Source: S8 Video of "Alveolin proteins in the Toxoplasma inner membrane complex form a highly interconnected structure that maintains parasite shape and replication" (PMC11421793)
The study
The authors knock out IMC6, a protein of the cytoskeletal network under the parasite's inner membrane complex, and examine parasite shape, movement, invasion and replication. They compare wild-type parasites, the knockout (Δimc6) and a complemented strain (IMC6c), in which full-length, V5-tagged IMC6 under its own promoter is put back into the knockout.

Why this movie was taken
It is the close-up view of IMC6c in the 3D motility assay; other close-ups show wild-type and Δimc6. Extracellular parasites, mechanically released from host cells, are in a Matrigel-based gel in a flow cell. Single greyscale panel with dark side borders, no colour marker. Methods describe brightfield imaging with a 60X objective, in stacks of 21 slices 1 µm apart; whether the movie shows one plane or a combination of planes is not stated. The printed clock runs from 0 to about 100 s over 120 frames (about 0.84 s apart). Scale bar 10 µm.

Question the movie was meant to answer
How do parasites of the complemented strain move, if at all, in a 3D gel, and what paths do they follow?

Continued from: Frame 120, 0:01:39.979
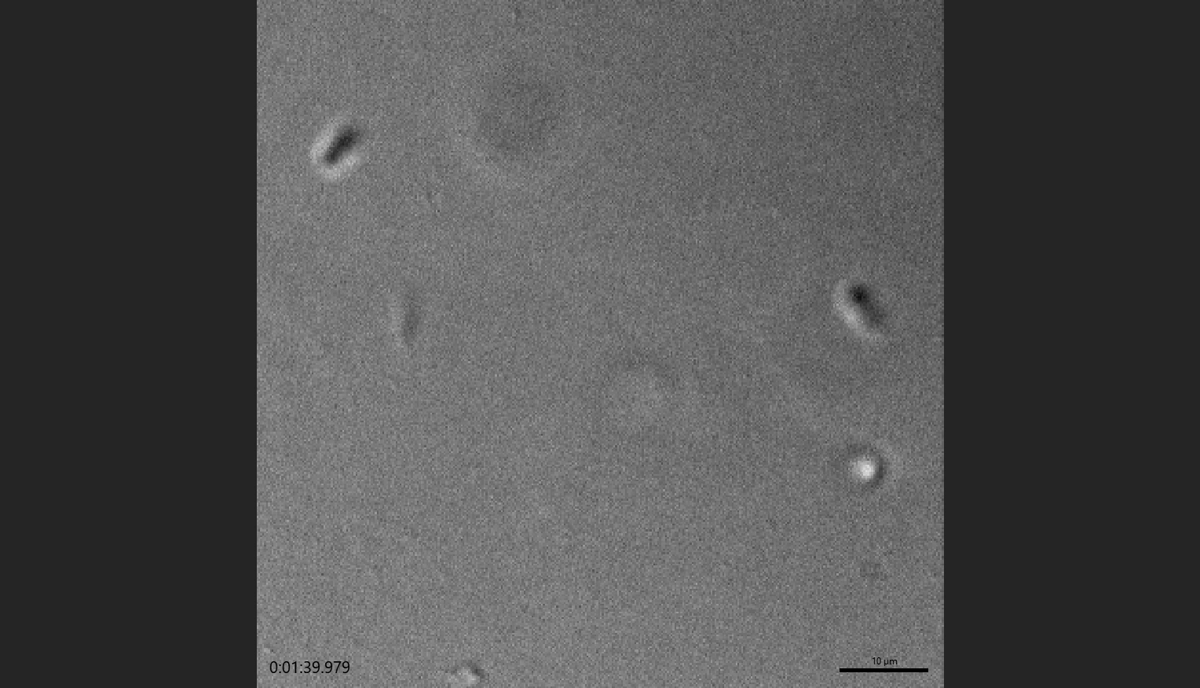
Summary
Toxoplasma tachyzoites glide without cilia or pseudopods. In the current model, an actin-myosin motor anchored in the inner membrane complex pulls secreted adhesins rearward against the surroundings. The alveolin network, which includes IMC6, and the subpellicular microtubules help to maintain the cell's curved form.

In this gel, two IMC6c parasites moved intermittently and independently. The first glided about 4 µm from time zero, turned by about 8 s, then rested for about a minute. It resumed near 71 s, moved several micrometres more and stopped again near 92 s. The mid-field parasite stayed in place until about 57 s, then glided in bursts of about 1 µm/s separated by slow spells below 0.5 µm/s, and ended about 20 µm from its start. It bent sharply near 64 s and 84 s, shortened to near-round profiles near 78 s and 92-94 s, and regained its length each time. Its cortex therefore flexed without lasting loss of form. A waist at 59-60.5 s and a notch at 69-71 s stayed fixed in the gel as the body moved through them, probably marking rings of adhesion. The faint elongated cell and round body made no sustained advance, ruling out bulk flow.

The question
The movie answers partly. Complemented parasites do move in the gel: the first glider advances at 0-8 s and about 71-92 s, and the mid-field parasite from about 57 s to 98 s. The latter's path is probably corkscrew-like, because its turns swing to alternate sides (62-64, 68-72, 74-80 and 84 s, and again after 92 s) and come with near-round profiles at 78 and 92-94 s, as expected of a chiral body rolling forward. Depth and handedness are unmeasured, so a helix is not proven. The first glider's path is too short to classify. The companion wild-type close-up also shows a parasite that rests, glides with sharp bends and rests again, so this behaviour is not abnormal in kind. With two moving cells, neither the motile fraction nor rescue can be judged.

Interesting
1. The mid-field parasite bends sharply as its front turns, then its rear follows and the body straightens (62-66 s, 84-87 s). The cortex may behave as a spring that helps steer the cell. The bending is fairly certain; elastic recoil is a guess. Tracking body curvature in 3D in all three strains would test it.

2. The first glider rests for a minute and then restarts, and the mid-field cell starts after nearly a minute still. Calcium signals may switch the motor on, but gel confinement could also hold cells. The restarts are certain, their cause is not. A calcium reporter imaged during gliding, with gels of different density, would separate these.

3. The mid-field parasite passes through a waist at 59-60.5 s and a notch at 69-71 s, each fixed in the gel, and its bend near 84-86 s also holds its place. Wild-type tachyzoites form such fixed constrictions about once per body length, where they pull the matrix inward (PMC9839348). The fixed positions are fairly certain; that they are adhesive rings rather than gel pores is likely but not shown here. Imaging a labelled matrix in all three strains would show whether fibres are pulled inward there, and whether loss of IMC6 changes the rings.

